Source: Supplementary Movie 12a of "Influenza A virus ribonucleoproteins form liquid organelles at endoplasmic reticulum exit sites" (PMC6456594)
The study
The authors examine the cytoplasmic inclusions in which influenza A viral ribonucleoproteins (vRNPs: viral RNA, polymerase and nucleoprotein NP) gather in infected cells, asking how they form, what physical properties they have, and how they respond to changes in the cell's environment.

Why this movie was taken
It is the pre-treatment half of a pair filmed around addition of 5% 1,6-hexanediol, an aliphatic alcohol used to tell liquid-like from solid-like condensates. This part is before addition; no drug is present. A human A549 lung epithelial cell was transfected with GFP-NP and co-infected with PR8 virus (MOI 10 in the movie legend; the related figure legend says 5), then imaged live from 8 h post-infection. The single grey channel is GFP-NP, which is incorporated into vRNPs; brighter means more GFP-NP. One panel, one cell. One frame every 2.0 s for 1 min; printed clock 00:00 to 01:00 (min:s). Scale bar 10 µm.

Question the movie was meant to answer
How is GFP-NP distributed in an untreated infected cell, and does its distribution change over one minute?

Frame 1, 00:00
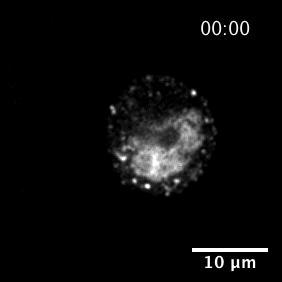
The infected cell has GFP-NP in two pools, as expected when influenza genomes are made in one compartment and assembled in another. From other work, NP enters the nucleus and coats new viral RNA, which with the polymerase forms vRNPs. These are exported late in infection and carried on Rab11 membranes, and in the cytoplasm they gather into inclusions near ER exit sites (PMC10695400), where the eight different segments are thought to meet before reaching the plasma membrane for budding.

Here, at about 8 h post-infection, a broad, textured mass of GFP-NP some 11-13 µm long, filling much of a cell only about 15 µm across, is probably the nucleus, still rich in NP; its darker hollow could be a nucleolus or a nuclear fold, and without a nuclear marker neither is certain. Around it, the cytoplasm holds many faint specks and a few bright inclusions of roughly 0.5-1 µm, mostly near the cell edge, so export appears well under way. Most of the bright ones are compact and rounded, but one has a drawn-out tail, and one looks like a touching pair. GFP-NP alone cannot separate vRNPs from free NP.

Round shape suits a liquid but does not prove it. This untreated minute sets the baseline of movement, fusion and persistence against which hexanediol, which disrupts many weakly held condensates, will be judged.

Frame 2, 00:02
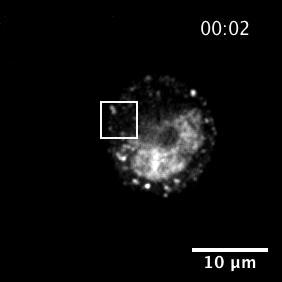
Within two seconds the smaller, irregular GFP-NP structures rearrange while the brightest rounded inclusions hold position, so the cytoplasmic pool is mobile but unevenly so. The tailed inclusion keeps its bright head, but its tail shortens and bends into a hook. That could be a soft condensate being pulled, vRNPs on a flexible Rab11 membrane tubule, or small neighbours moving beside a rounder body; these frames cannot separate them. Near the lower cell edge, faint branched material now appears as a compact spot with a smaller one beside it, which may be gathering of vRNPs or just a move into focus.

The touching pair, now boxed by the authors, stays elongated without rounding into one, though two seconds is too short to exclude slow fusion. The probable nucleus remains NP-rich, and its hollow now looks rounder and better bounded, which slightly favours a nucleolus over a fold. I see no net export or loss of inclusions.

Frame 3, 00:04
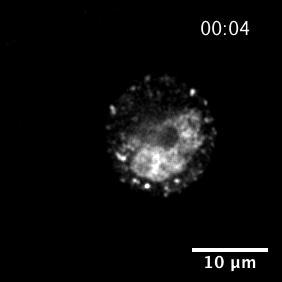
The inclusions mostly keep their places over these two seconds, while the material around and between them continues to shift, so GFP-NP's overall layout is steady and its fine structure is not. The hooked inclusion stays bent in much the same shape, so its curve is not a passing flicker. A free droplet this small with low viscosity and appreciable surface tension would be expected to round up quickly, so the inclusion is probably more viscous, held on a membrane, or made of several bodies in contact.

The touching pair now looks like a smoother, brighter short rod. Its lobes may be merging, but a small focus change could also blur the gap, and it has not rounded. The compact spot near the lower edge has faded back into weak specks, which weakens my suggestion that vRNPs were gathering there. The hollow in the probable nucleus looks less sharply closed than before, so its outline no longer favours a nucleolus.

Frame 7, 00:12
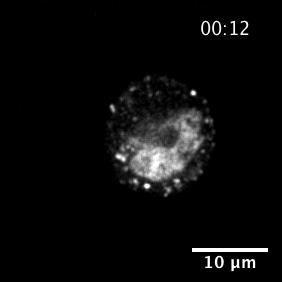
The hooked inclusion unbends over these eight seconds without breaking up, so at least some of these vRNP-rich bodies are deformable or made of parts that can move past each other. Its two arms open from a bent shape at 00:06 to a nearly straight bar by 00:08, then show as two bright lobes side by side by 00:12. This fits small inclusions in contact, or vRNPs on a flexible Rab11 membrane, better than one free, low-viscosity droplet, which should have rounded up. Whether the lobes will separate or fuse is still open.

The inclusion at the upper edge, slightly elongated at 00:04, is close to round afterwards, as a relaxing liquid would be, though a small tilt or focus change could do the same. The rod-like one on the opposite edge remains elongated. The brightest bodies barely travel, while faint specks around them keep changing, probably by short-range motion. The hollow in the probable nucleus stays put, so it is a real, stable NP-poor region, with no visible net export.

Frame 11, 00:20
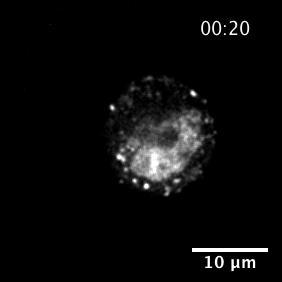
The rod-like inclusion at the cell edge, which I take to be the earlier touching pair, becomes compact and nearly round. It is still elongated at 00:14, close to round by 00:16, and stays so through 00:20, while its total GFP-NP signal changes by only about a tenth. This is what two vRNP-rich bodies would do if they coalesced and surface tension rounded the product. The rod had already been drawing in, from about 0.7 µm at the start to 0.6 µm at 00:14, so the rounding looks like the last step of a gradual shortening rather than a sudden release. A rod turning end-on to the focal plane would look much the same, so fusion is likely but not proven.

The inclusion at the upper edge has lengthened again, so its earlier rounding was not a one-way relaxation; tilting or transient pulling now seems more likely there. The formerly hooked inclusion keeps two joined lobes, now unequal in brightness, neither fusing nor separating.

The probable nucleus keeps its hollow, while the NP-rich band inside it looks straighter and more continuous, perhaps a dense region or envelope fold. No net export is evident.

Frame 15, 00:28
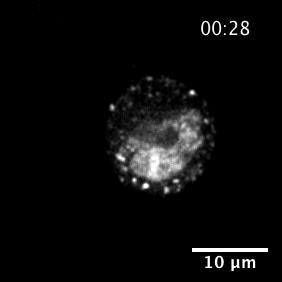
The cytoplasmic inclusions keep their places and number over these eight seconds while their shapes keep fluctuating, so in the untreated cell GFP-NP is sorted into persistent bodies that are not rigidly shaped. The two lobes of the formerly hooked inclusion become one nearly continuous bar by 00:24 and remain largely so, though still elongated. The lobes may be merging, but a free, low-viscosity droplet should have rounded by now, so clustered vRNPs held on a membrane, or a more viscous body, remain better explanations. The upper-edge inclusion stays stretched through 00:26 and is compact again at 00:28; this repeated reversal suggests tilting or intermittent pulling. The recently rounded body on the opposite edge turns slightly oval again from 00:24 but does not split back into two lobes, which is compatible with the earlier possible fusion without proving it.

In the probable nucleus, the NP-rich band persists, so it is a stable structure. The hollow lies on the concave side of the bright mass and grades into a dimmer region, so an indentation of the nucleus is as plausible as a nucleolus.

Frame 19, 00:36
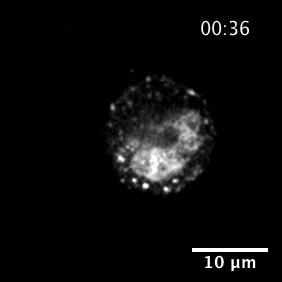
The cytoplasmic inclusions persist as separate bodies while changing shape, so the untreated cell continues to hold its GFP-NP in a stable but deformable set of condensates. The formerly hooked inclusion shortens from about 0.75 to 0.6 µm at 00:30, draws out partly again at 00:32, and is a bright body with a small bump at 00:34 and 00:36. Its lobes may be merging, but the rebound at 00:32 shows the shortening can reverse, and tilting would look the same. The upper-edge inclusion, compact at 00:28, is stretched again by 00:30 and stays so, which again fits tilting or pulling by an attached membrane better than free relaxation. An irregular inclusion near the lower edge is brighter and more compact by 00:30 and remains so, through rounding or a move into focus.

Beside the probable nucleus, a small cluster of specks stays separately resolved against a dim background that does not change measurably, so these are probably cytoplasmic bodies. The balance of GFP-NP between the nuclear mass and the cytoplasm also stays level, with no sign of net export. The NP-rich band and the hollow both persist.

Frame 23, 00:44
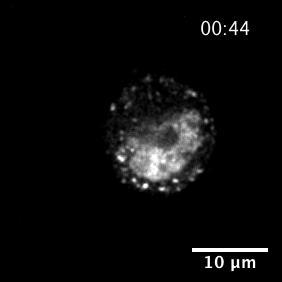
The infected cell keeps its vRNP-rich inclusions as discrete bodies, but two of them change abruptly. At the upper edge, the inclusion that has so often stretched dims from 00:42 and at 00:44 resolves into two unequal parts about 0.7 µm apart. This could be the start of a division, or two touching bodies turning to lie side by side in the focal plane.

At the lower cell edge, an inclusion that barely moved through 00:42 has its bright centre about 0.4 µm along the edge at 00:44, toward the brightest inclusion, and has changed from round to elongated, with dim material left over its old place. A pause followed by a quick shift with stretching would fit a pull from an attached Rab11 membrane or motor, though vRNPs redistributing within one extended body, or a neighbour coming into focus, could look similar. The brightest round inclusion stays put, so this was not whole-cell drift.

The formerly hooked inclusion draws out into two parts again at 00:42 and is compact, with a bump, at 00:44, so its earlier shortening was not completed fusion. Loose material near the lower edge again resolves into small spots, but similar gathering has reversed before.

The specks beside the probable nucleus persist, supporting a cytoplasmic location, and no net export is evident.

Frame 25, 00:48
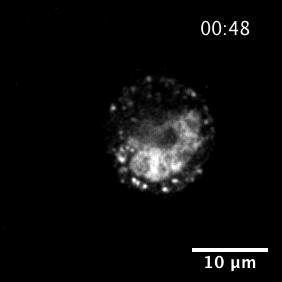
GFP-NP-rich material appears to pass from one inclusion to another at the lower cell edge. The brightest inclusion is drawn out toward its neighbour at 00:46, and by 00:48 that neighbour carries an extra touching lobe. The donor has lost about a quarter of its signal since 00:44 while the neighbour has gained about 40%, and the pair together has not dimmed. That balance favours a piece splitting off and docking over a change of focus, though an independent inclusion passing between them cannot be excluded. In other work, liquid viral inclusions fuse, divide and slide along the ER (PMC10695400).

The inclusion that had shifted along the edge moves back: most of its displacement is undone by 00:48, when it is nearly round again. Stretching and recoil fit a soft body pulled and released, or one held by a tether, rather than sustained transport.

The two parts of the upper-edge inclusion remain resolved about 0.7 µm apart, one dimmer than the other, so that change is not a single-frame flicker.

The formerly hooked inclusion again extends a curved arm toward nearby specks. In the probable nucleus, a patch near the lower margin brightens, through local NP rearrangement or focus; the band and hollow persist.

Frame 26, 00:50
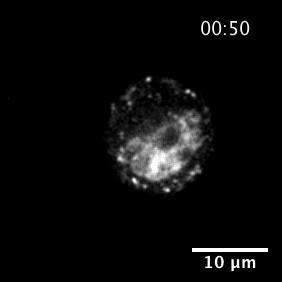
The cell seems to change level or tilt relative to the focal plane, so most of what differs here is probably a new slice through the same GFP-NP pools. Several separated inclusions change together within two seconds, although the cell as a whole hardly moves sideways: the bright body on the left cell edge is reduced to a faint streak, and two lower-edge inclusions dim sharply, while the topmost inclusion brightens. Dissolving that many condensates at once, with no drug present, is much less likely, although this single plane cannot show where the missing bodies went.

The neighbour that had gained a touching lobe is now one elongated body; its lobes may be coalescing, but refocusing could equally hide the gap. The upper-edge inclusion appears as two distinct spots, about 0.8 µm apart, so it now consists of two bodies or a narrowly joined pair. The formerly hooked inclusion loses its curved arm and keeps a compact head with a short tail.

In the probable nucleus, the hollow is now an oval rimmed by NP signal on all sides, which favours an internal NP-poor region such as a nucleolus over an open indentation. The NP-rich band persists, and the brighter material beside it need not be newly arrived NP.

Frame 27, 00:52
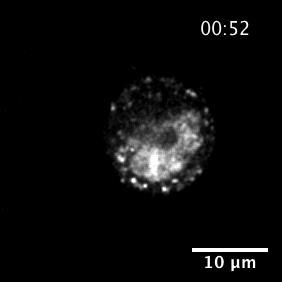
The cell regains much of its earlier inclusion pattern within two seconds, which supports a brief change of focal level at 00:50 rather than condensates dissolving. The body on the left cell edge returns as a compact spot in its old place and the dimmed lower-edge inclusions brighten again, while the topmost one fades. Dissolving and re-forming at the same sites this quickly is much less likely.

The lower-edge exchange, however, does not revert with the focus. The neighbour that received the extra lobe is now a single, nearly round body about 40% brighter than at 00:44, and the donor stays about 30% dimmer, so a lasting transfer of GFP-NP followed by coalescence is the likeliest reading. A soft body would round in this way. A faint curved strand still joins the two, perhaps vRNPs on shared membrane or a thin neck of the condensate.

The two parts of the upper-edge inclusion look joined again, still about 0.7 µm apart. The formerly hooked inclusion remains a bright head with a small projection.

In the probable nucleus, the NP-rich band persists. The hollow's upper-left rim fades and it again grades into dim material, so its closed outline at 00:50 was weaker support for a nucleolus than I suggested.

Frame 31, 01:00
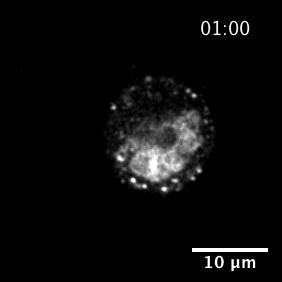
The infected cell ends the minute with GFP-NP still divided between an NP-rich probable nucleus and discrete cytoplasmic inclusions, although some inclusions keep rearranging. The two parts of the upper-edge inclusion, joined at 00:52, draw apart to about 1 µm by 00:56 and are distinct and rounded at 01:00. One body may have divided, but two neighbouring vRNP-rich bodies that had been in contact could part in the same way. At the lower edge, the enlarged receiver and the diminished donor keep their new sizes, with a faint strand still between them, so that redistribution lasts. The formerly hooked inclusion draws out at 00:56 and shortens again by 00:58, still without completing fusion. Two inclusions on the lower right edge become brighter and more compact, through condensation or focus.

The nuclear band and hollow persist, without visible net export. The untreated baseline is therefore stable overall but locally dynamic: inclusions persist for a minute while deforming, exchanging material and sometimes separating. That fits soft, liquid-like bodies, possibly tethered to membranes, but does not establish their material state.

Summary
From other work, influenza vRNPs form in the nucleus, are exported, and travel on Rab11 membranes to inclusions near ER exit sites (PMC10695400), where the eight segments may meet. Throughout the minute, this infected cell keeps GFP-NP in a probable nucleus and in discrete cytoplasmic inclusions, the brightest mostly near the cell edge. The inclusions persist but change shape. The hooked body unbends between 00:06 and 00:12, then lengthens and shortens without completing fusion. The left-edge rod draws in slowly and rounds up between 00:14 and 00:16, possibly by coalescence. Between 00:44 and 00:52 the brightest lower-edge inclusion appears to pass material to its neighbour, and both keep their new sizes. The upper-edge body alternates between compact and elongated, resolves into two parts at 00:44, and ends as two spots about 1 µm apart. Another lower-edge body shifts about 0.4 µm at 00:44 and moves back by 00:48. A brief focal shift probably explains the dimming of several inclusions at 00:50. No net nuclear export is evident.

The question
The movie answers this clearly for overall distribution and partly for change. GFP-NP occupies a broad, probably nuclear pool, discrete inclusions and fainter cytoplasmic specks. Comparing 00:00, 00:36 and 01:00 shows the same layout and no wholesale loss of inclusions; the ratio of cytoplasmic to nuclear signal stays within 0.25-0.28, and overall brightness does not fall, so bleaching is negligible over this minute. Local distribution does change: material moves between two lower-edge inclusions, the left-edge body is elongated at 00:12 but more compact at 00:36, and the upper-edge body is single at 00:12 but two spots at 01:00. A single plane cannot always separate fusion, division or deformation from tilt and focus. The dynamics are compatible with liquid-like inclusions, but hexanediol's effect must be judged from the second half, with an untreated cell filmed equally long as its control.

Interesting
First, the lower-edge exchange is the best evidence here that inclusions trade contents. The donor loses about 30% of its signal and the receiver gains about 40%, the pair together does not dim, and the change outlasts the focal shift. I am fairly confident of the redistribution, less so that one droplet split and its piece fused. Photoactivating the donor, in volumes, would show whether its contents reach the receiver.

Second, shape relaxes unevenly. The left-edge rod shortens gradually, rounds within two seconds and later becomes only slightly oval, whereas the hooked body never settles into a sphere. The rod may have coalesced or turned end-on; the hooked body may be vRNPs tethered to flexible membrane, or several touching inclusions. Fast volumetric imaging with Rab11 and ER markers, plus microtubule disruption, would separate these.

Third, the probable nucleus keeps a dense NP band and an NP-poor hollow. Their persistence is fairly certain, but their identity is not: the hollow could be a nucleolus or an envelope indentation, and the band a fold or an NP-rich domain. Lamin and nucleolar markers, with viral RNA FISH, would distinguish these.

